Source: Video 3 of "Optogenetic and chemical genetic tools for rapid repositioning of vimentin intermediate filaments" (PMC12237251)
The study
The authors build chemically and light-induced systems that couple vimentin filaments to microtubule motors in cultured mammalian cells, and use them to study how vimentin relates to other cell structures.

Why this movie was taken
It is a live test of the chemical system with a plus end-directed motor. A COS-7 cell co-expresses vimentin tagged with mCherry and FKBP (Vim-mCh-FKBP) and a fragment of the kinesin-1 motor KIF5A fused to FRB (HA-KIF5A-FRB). Rapalog makes FKBP and FRB bind, so that the motor is recruited to vimentin. There is a single panel showing only Vim-mCh-FKBP, in inverted grey (darker means more signal); the motor and microtubules are not shown. Live imaging was by spinning disc confocal microscopy. The movie starts when rapalog is added; the printed clock (hh:mm:ss) runs from 00:00:00 to 01:00:00, with distinct frames about 10 s apart (inferred from the frame count). Scale bar 20 µm.

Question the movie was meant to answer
Does the distribution of tagged vimentin change after the motor is recruited to it, and if so how, where in the cell and over what time?

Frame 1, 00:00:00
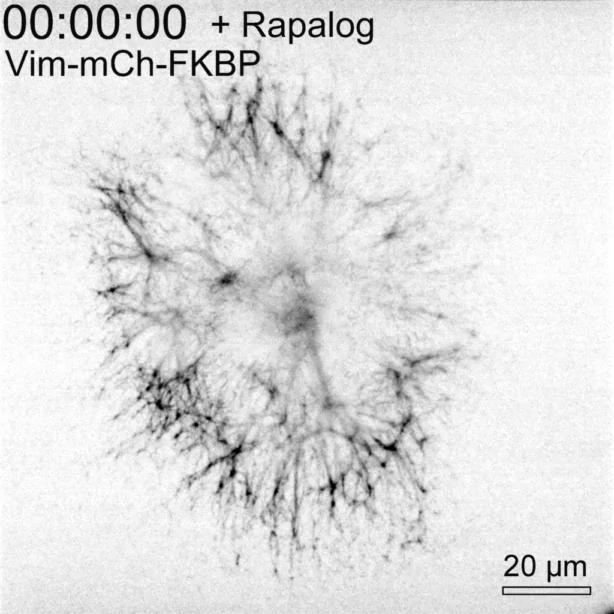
Vimentin assembles into flexible, non-polar filaments that form a cytoplasmic network. In other work, kinesin-1 carries these filaments outward along microtubules, dynein opposes it, and crosslinkers such as plectin tie the network to actin and microtubules. Here the tagged vimentin presumably co-assembles with the COS-7 cell's own protein, so the signal reports the shared network. Rapalog should clamp the KIF5A fragment onto the FKBP tags, and because most microtubule plus ends point toward the cell edge, the added force should be outward. The test is whether that force can overcome the network's anchorage and entanglement.

At rapalog addition, the network is intact and extended. Filaments and bundles radiate through a territory roughly 90–115 µm across and converge on dense knots, especially in the lower-left and lower arc and at the upper margin. Fine strands still cross the interior, and a diffuse central patch trails a thick bundle toward the lower cytoplasm; this is probably perinuclear vimentin, partly out of focus. Vimentin is therefore already rich toward the periphery before rapalog can have done much. That may reflect a focal plane near the cell base, this cell's own architecture, or some rapalog-independent motor effect, so redistribution must be judged against this starting pattern.

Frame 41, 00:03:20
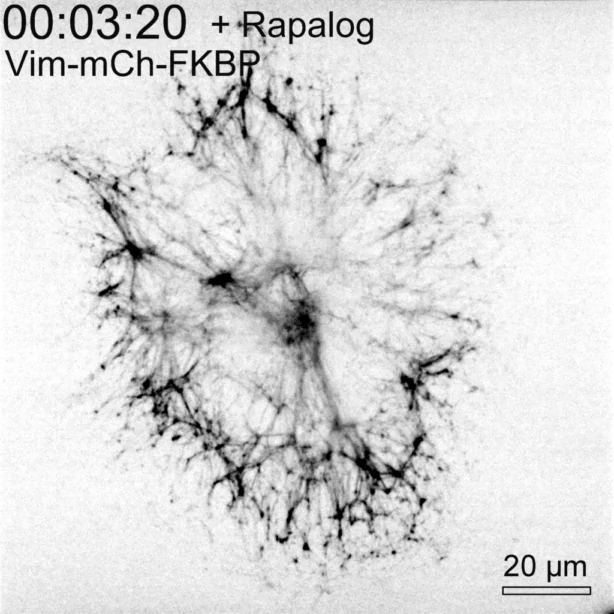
The vimentin network is being pulled outward and gathered into coarser bundles within about three minutes, as expected if rapalog has loaded KIF5A motors onto it. Movement is already under way in the first minute, about 1 µm at opposite margins, and keeps a nearly constant pace, so no lag before loading is visible here. Knots on opposite sides move away from the cell centre, roughly 3–4 µm at the left and right margins and 5–6 µm along the lower arc, so this is not drift of the whole cell. At the upper left, a fine strand array reaches about 10 µm farther out.

The knots average 15–30 nm/s, far below the speed of unloaded kinesin-1, so the motors are probably hauling an entangled, anchored network. Fine strands are merging into thick, knotted cables, probably as motors sweep neighbouring filaments together. The central patch has not emptied and stays tethered to the lower arc by a lengthening bundle. It looks darker and sharper, but signal rises across the cell, so focus or brightness may contribute.

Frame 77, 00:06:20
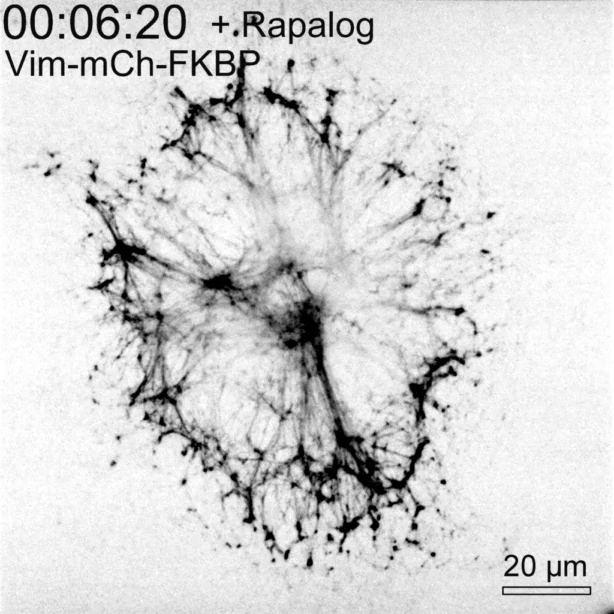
Vimentin is now piling up near the cell edge while a central core resists, so the network is separating into peripheral clumps and a few cables under probable tension. Fine strands around the margin condense into compact, often isolated knobs, as expected if motors carry filaments toward microtubule plus ends and run out of track; the microtubules are not shown, so this is inferred. At the upper left, the continuous array breaks up, leaving separate clumps beyond the main bundle. Strands may have snapped there, or thinned below detection.

Margin knots creep roughly 2–5 µm farther out, steadily and no faster than before, which fits a load-limited pull. The central patch and the inner left knot barely move. The bundles linking them to the periphery thicken and darken, especially the lower one, whose strands merge into a straight cable. The core is probably held by perinuclear anchorage or entanglement, though general darkening means its stronger signal need not be extra vimentin.

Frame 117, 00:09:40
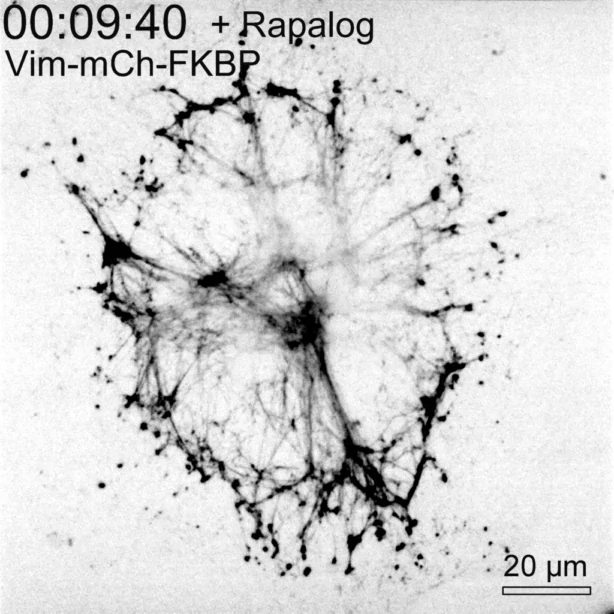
The vimentin network is coming apart into two fractions: pieces free enough to be hauled to the margin, and cables still tied to the core. Fine strands near the edge keep collapsing into rounder, denser knobs, many now isolated. On the right, one knob moves about 4 µm outward while trailing a thin strand toward the cell centre, as expected if motors drag a filament mass that is still tethered. The most detached upper-left clumps travel farthest, roughly 5 µm.

Tethered vimentin yields more slowly. The lower cable's outer junction advances about 3 µm while the central patch barely shifts, so the cable stretches, slides or straightens. At the lower right, separate thick pieces line up into one nearly straight cable, which suggests tension between knots. Inside the lower-left region, by contrast, some remaining strands curve loosely, probably slack or cut off from the pull. Movement stays gradual, consistent with motors working against entanglement and anchorage rather than one sudden rupture.

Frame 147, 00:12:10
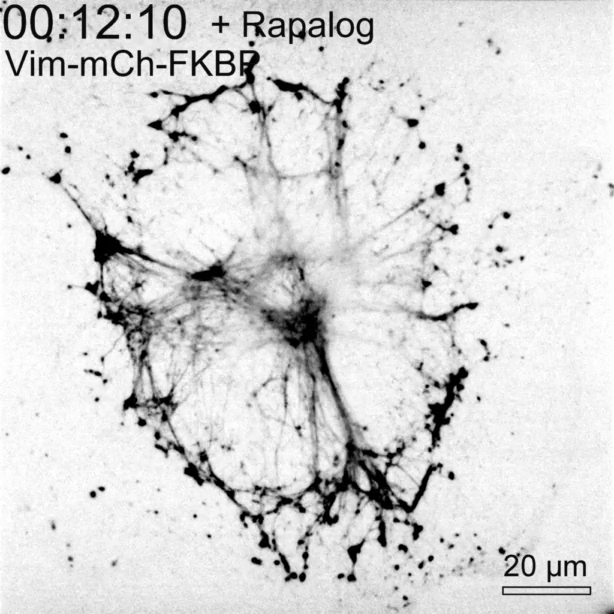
The vimentin network is now parting at weak links while its firmly held core stays put. At the lower right, the thick cable that had lined up between two marginal knots thins and separates by about 11:00. Its upper piece then shifts roughly 2 µm outward and becomes knobbier, leaving a gap of several micrometres. The ends do not spring far apart, so motors pulling the two pieces toward different parts of the edge probably drew the link out, rather than a taut cable snapping.

Freer vimentin still moves fastest: the outermost upper-left clumps advance about 4–5 µm, nearly 30 nm/s, while the large left knot behind them moves about 3 µm and its connecting strand thins. The inner left knot narrows toward that marginal knot, suggesting that force is passing inward. The central patch and the lower cable's outer junction hardly move, so strong anchorage still balances the pull there. Fine strands keep clearing from between the cables, probably gathered into bundles and marginal clumps.

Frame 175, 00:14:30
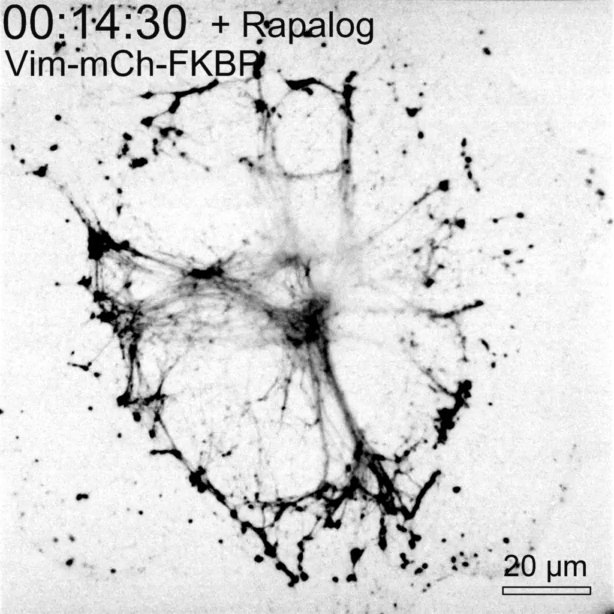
Vimentin's weaker connections between core and margin are now failing, leaving the lower interior increasingly bare. Fine strands that ran from the central patch toward the lower arc fade or part progressively; by 14:30 several persist only as short, branched, knob-tipped stumps attached to the core. This supports the earlier guess that the loosely curved strands there were slack or cut off, although some may have left the focal plane. The surviving bundle bends smoothly into the lower arc, probably because pull is now concentrated on fewer links.

Breakage also reaches the upper margin, where the left arm of the arc thins and nearly separates from its neighbouring knot. The outermost upper-left clumps still advance about 4 µm, while the large left knot and lower cable junction move only 1–2 µm and the central patch stays put. Thus the peripheral pull has not slowed, nor has the core yielded. At the lower right, the freed thick piece shortens and thickens, suggesting compaction once its link was lost.

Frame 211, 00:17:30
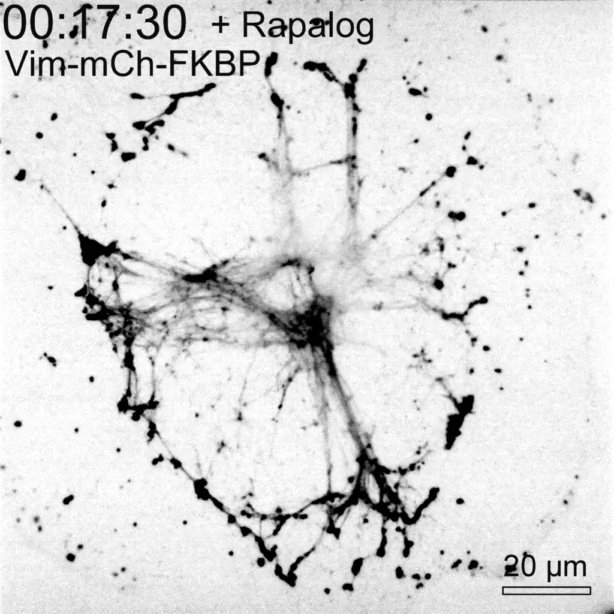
Losing a lateral link at the upper margin has let a neighbouring part of the vimentin network change course, so cables there were probably under sideways as well as outward tension. As the arc's left arm fades, by about 15:00, the knot it held and its strand shift about 3.5 µm toward the neighbouring right-hand cable, at a near-constant 30 nm/s until about 16:10, then almost stop. Elastic recoil would usually start fast and decay, whereas this pace matches motor-hauled pieces elsewhere, so relaxation and motor pulling cannot be told apart. The sagging strand joining the two cables also straightened and shortened, so its slack was taken up. The gap beside the knot widened mainly because the knot left; the arc's remaining piece shifted only 1–2 µm.

Elsewhere the motors probably keep hauling freed pieces. The farthest upper-left clump advances about 4 µm while its tether to the large left knot fades, and at the upper right a knob extends its straight strand by about 3 µm. The large left knot moves 2–3 µm, but the core barely yields. Beneath it, the interior clears further, and residual strands collapse into small star-shaped remnants.

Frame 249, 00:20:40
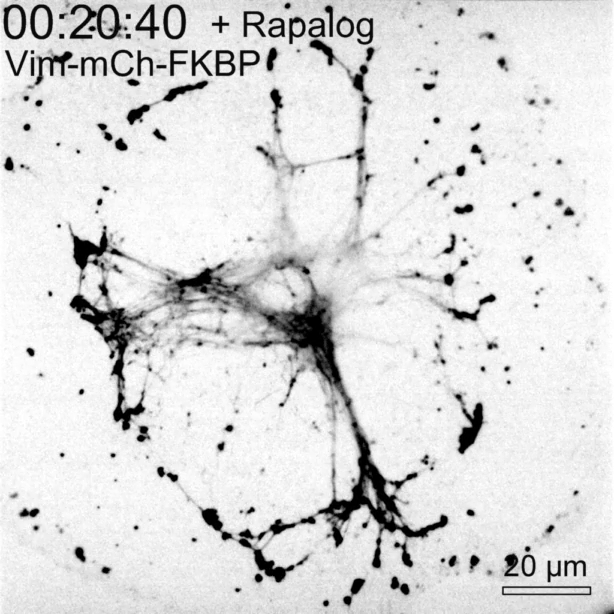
Vimentin's ring-like chain at the margin is now breaking into separately moving segments, so failure involves links along the periphery as well as those to the core. The lower-left chain thins into beads and opens gaps; the knot below moves about 6–7 µm outward while the left cluster shifts only 2–3 µm. Unequal pull toward different stretches of edge probably drew the link out. A strand within the lower arc also parts, and its nearby tip rounds up rather than advancing, suggesting compaction or slight recoil.

Small star-shaped remnants in the interior condense into compact knobs. One moves about 3–4 µm outward, so disconnected vimentin can still be transported, but the other only wavers by about 1 µm and ends near where it began, so transport is not guaranteed. The lower cable narrows as its outer strands draw together and its junction advances about 3 µm, while the core hardly moves: probably tension-driven bundling against firm anchorage. The cross-strand between the upper cables, earlier shortening, now lengthens by about 1–2 µm as the right cable moves outward.

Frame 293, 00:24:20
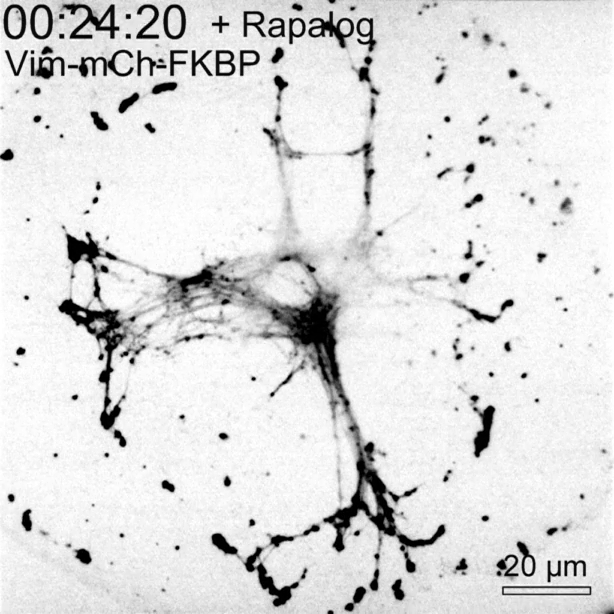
The vimentin network is now fragmenting faster than its core is yielding, and fragments move according to which links they still have. In the lower-left chain, the bead pair is drawn about 3 µm toward the larger knob until about 22:00, then stalls as the joining strand fades, gone by 23:40. The knob slows to about 20 nm/s between 21:40 and 22:40, then recovers to nearly 40 nm/s; that is about its pace before slowing, so loss of a drag-producing tether is possible but not shown. The two small interior knobs also separate: one waits until about 22:00, then quickens to about 60 nm/s and covers about 8 µm outward, the other only about 2 µm, so freed pieces probably differ in motor engagement or residual attachment.

Core-to-margin links keep failing. The lowest strand joining the left cluster to the core opens a gap around 22:30, and the straight upper-right strand parts behind its advancing knob. At the upper left, an elongated piece splits into two compact bodies. The core and inner left knot barely move, while the surviving cross-strand between the upper cables lengthens by about 2 µm, probably still under tension.

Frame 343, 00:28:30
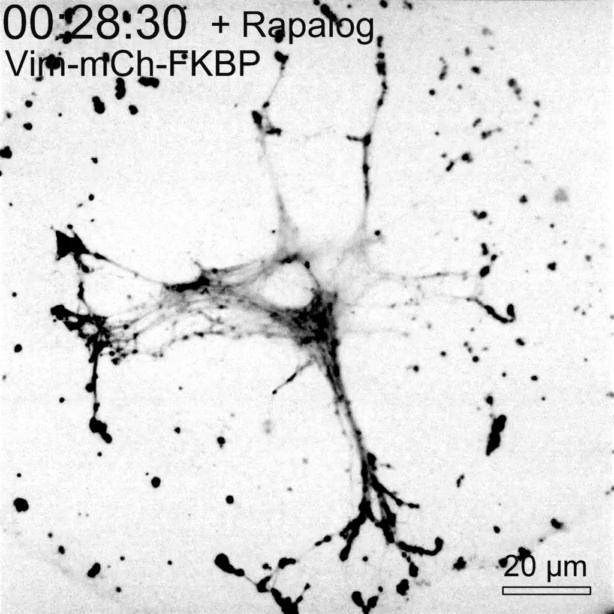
The last lateral brace between the two upper vimentin cables is failing, releasing them to follow separate pulls. The cross-strand thins, stays traceable until about 27:50, and by 28:30 leaves stubs joined by only a faint trace. The left cable's knot moves about 5 µm outward and away from its partner, probably under motor pull toward a different stretch of edge. Much of this displacement precedes the near-separation, arguing for gradual drawing-out rather than sudden recoil.

The lower arc's left arm also breaks into beads as its outer knob advances about 5 µm, whereas the junction barely moves. The thin strand beside the lower cable swings inward and fades, probably bundling into it or failing. Detached upper-left pieces move 4–6 µm, and several elongated pieces become shorter or rounder, suggesting compaction without tension. The central core still holds. A beaded strand again spans the left-hand gap reported at 22:30, so that break may have been incomplete or bridged by a neighbouring strand.

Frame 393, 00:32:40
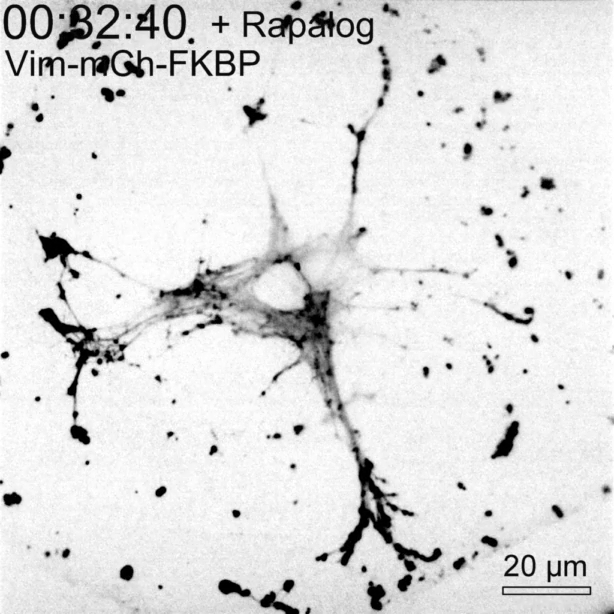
The vimentin core is losing its long tethers, leaving the remaining links to hold it unevenly. The upper-left cable thins below its knot, which is isolated by about 32:00; a tapered stub stays on the core, and the knot becomes a compact cross shape. It moves only about 2–3 µm with no jump, so the cable probably drew out under low tension. The left-hand strand that seemed to re-bridge its gap now parts decisively: by 30:40 its inner half is beading and gathering against the core, while its outer beads bunch into the left cluster. The lower arc's left arm also separates, moving about 5 µm outward.

The core itself, fixed until now, shifts about 1.5 µm toward the left cables while right-hand fragments still travel the opposite way by 3–6 µm, so this is not stage drift. Probably the left pull is less opposed as right-hand links fade. The central patch looks more diffuse, through spreading, vimentin loss or a focus change.

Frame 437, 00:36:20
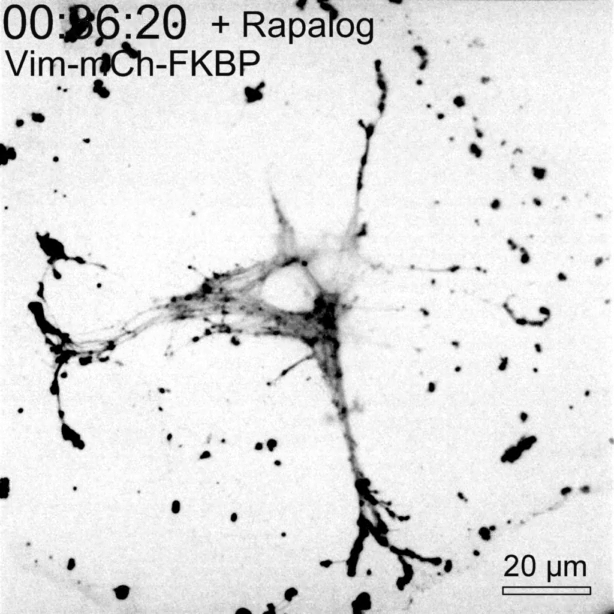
The vimentin core is losing another left tether and shifting back the other way, as if it sits at a changing balance of pulls. The strand from the large left knot to the core thins through about 34:00 and then parts, leaving a beaded stub on the knot. The core creeps roughly 2 µm away from that side, reversing its earlier shift, while the lower left cluster advances about 5 µm outward, so stage drift cannot explain it. The movement is gradual, so elastic recoil is unlikely; rebalanced motor forces or movement of the cell body could account for it.

The surviving left bundle takes up the widening distance: its beaded mesh draws out into longer, more parallel strands. The lower cable also lengthens by about 2–3 µm as its branched end moves outward and gathers inward. On the right, a piece whose outer end was already hooked opens into a fuller U as its link to the core fades, probably because its inner arm is no longer held taut.

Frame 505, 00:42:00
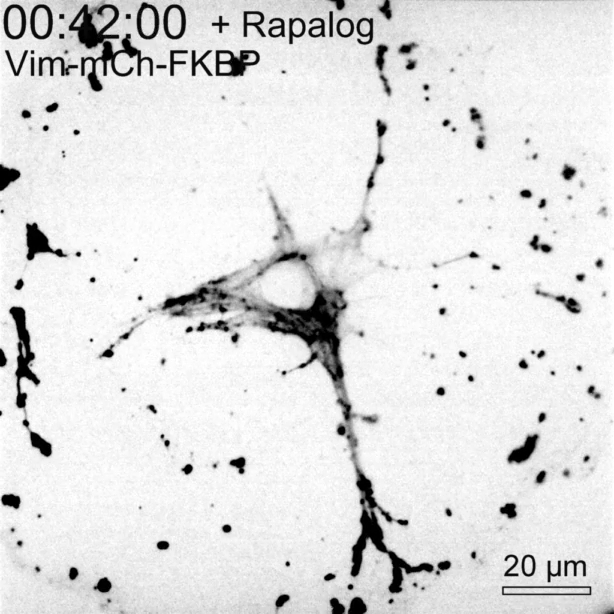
The vimentin core is losing its last broad connection to the left margin, and it hardly recoils. The left bundle narrows from several parallel strands to one beaded thread by 39:10, then parts before 40:00. The inner stub, ending in a knob, stays within about 1 µm, so the link was probably drawn out, or slid apart, under little stored elastic tension.

The left cluster advances roughly 8 µm overall, but no faster after release (about 30, then 20–25 nm/s), suggesting that its own motors and local drag set its pace more than this tether did. It straightens along the margin as its outer stub folds in. The upper-right cable also breaks, drawn out gradually until a gap of about 6 µm is open. The lower cable is now the core's main surviving arm, yet the core does not shift toward it, favouring local anchorage over a simple balance of opposing cables.

The curled right-hand piece straightens, its knob leading outward, so motors probably re-tensioned it. Free fragments still move up to 9 µm.

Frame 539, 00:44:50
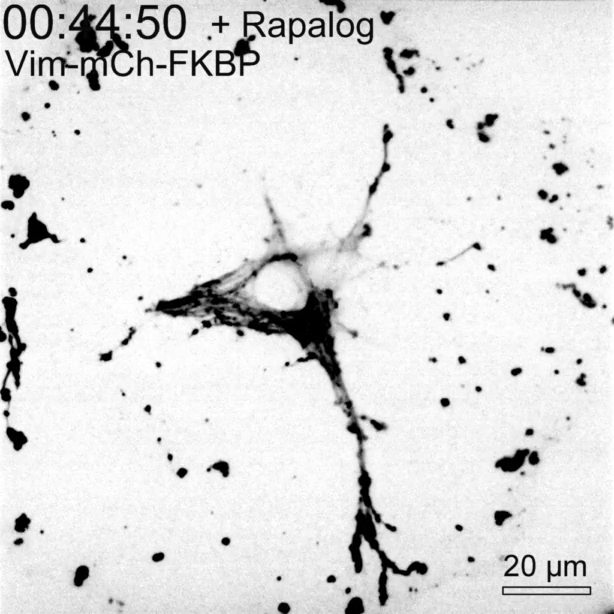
The vimentin core is creeping toward the left margin even though its last broad tether on that side has parted. The dense core and the clear oval it wraps, possibly part of the nuclear region, move about 1.5–2 µm, and the tapered left arm advances similarly. The upper-right cable tip and some right-hand fragments move 1.5–3 µm the opposite way, ruling out stage drift. The shift is gradual, about 10 nm/s, so motors on the core itself or movement of the cell body fit better than pull through a long cable or recoil.

The core is also compacting: loose strands beneath its left arm fold into it. The thread beyond that arm gathers into beads and parts near its base by 44:50, while its outer knob stays almost still, again with no snap-back.

The lower cable holds, its branched end swinging several micrometres leftward. Marginal clumps now slide partly along the edge, and some regroup, probably because little outward track remains.

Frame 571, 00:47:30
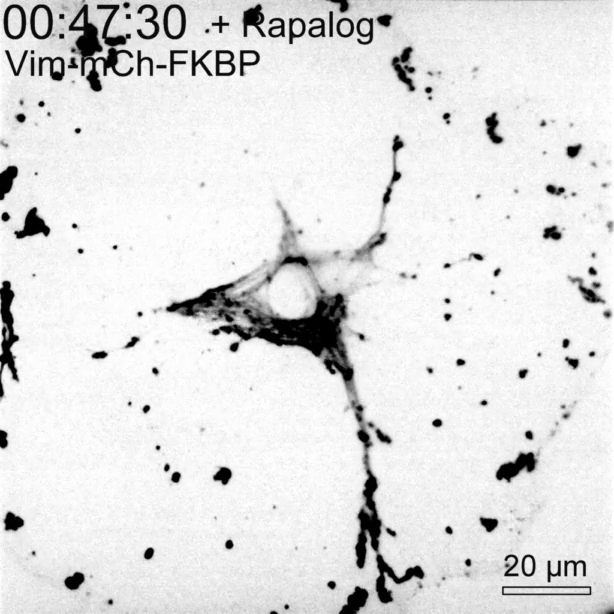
The vimentin core has reversed direction and now creeps away from the left margin, carrying its attached arms as one linked assembly. The oval and dense core move about 3 µm, at a steady pace of roughly 25 nm/s until about 46:40, and then stop; the left arm follows, and the upper stub and upper-right cable end move the same way while left-hand fragments move 1–3 µm outward, so this is not stage drift. Loss of the thin left thread may have released some restraint, since its gap widens to about 10 µm. But the oval moves at least as far as the arm tip and does not decelerate as a recoil would, so movement of the nucleus or cell body is probably a larger part than recoil from the break.

The lower cable's branched end stays within about 1–2 µm, so the cable swings with the core rather than reeling it in. A side branch at its root curls and folds into the bundle, consistent with compaction once an end is free. Many marginal clumps still move outward, some by about 5 µm.

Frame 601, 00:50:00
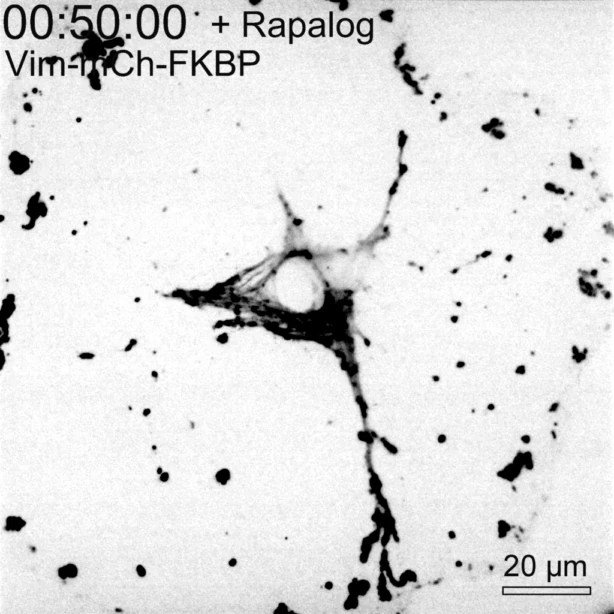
The vimentin core resumes creeping away from the left margin, while its tapered left arm pivots instead of following. The oval and dense core shift roughly 2 µm, obliquely toward the upper right; the arm's tip swings about 3 µm toward the upper margin and extends slightly outward, so the core assembly no longer moves as one linked unit. Motors on the arm probably pull it independently of the nucleus or cell body.

The lower cable stretches by about 1–2 µm as the core recedes, and the flap at its root finishes folding into the bundle by about 48:20. On the upper-right side, the hazy mesh joining core and cable thins further, leaving that link weak.

Freed fragments remain unequal: several lower ones advance about 3–4 µm, yet one round interior clump stays put, probably anchored or poorly coupled to motors. Upper-left clumps move 3–5 µm mainly along the edge and become more compact, fitting motors near the end of their outward track.

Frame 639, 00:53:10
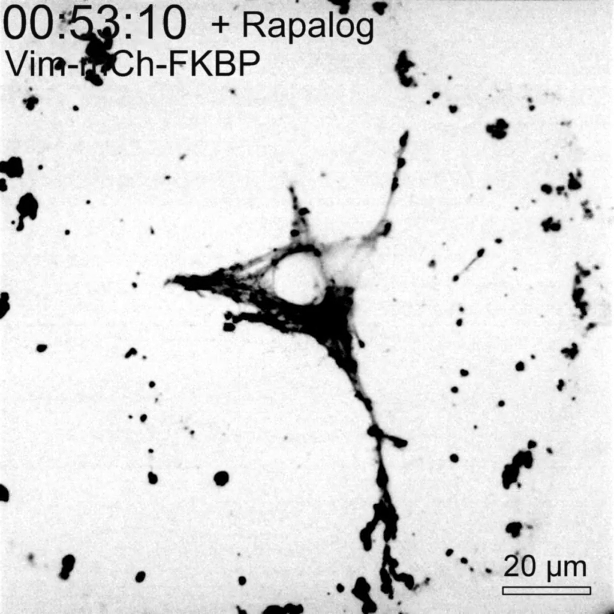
The vimentin core slows further, while its arms keep shifting partly on their own. The oval and dense core move about 1.5 µm, at 7–8 nm/s, now mainly toward the upper margin. The tapered left arm swings about 2.5–3 µm the same way without lengthening, so roughly half of its swing is shared with the core, and the upper stub pivots about 3 µm to the right. Motors acting on each arm could explain the remainder, with movement of the cell body carrying the rest.

As the left arm pivots, the beaded strand beneath it, drawn against the core by about 51:40, separates again as a short finger. A nearby round clump moves roughly 3 µm to meet its tip, so loose vimentin may still re-associate. The lower cable shifts 1–2 µm sideways without clear stretching, and the hazy upper-right link, though weak, holds.

One small left-hand fragment pauses, then travels about 10 µm outward at roughly 60 nm/s, among the fastest movements yet, probably because it is no longer tethered. The round interior clump still hardly moves, and the elongated upper-right marginal chain compacts, so transport remains fragment-specific.

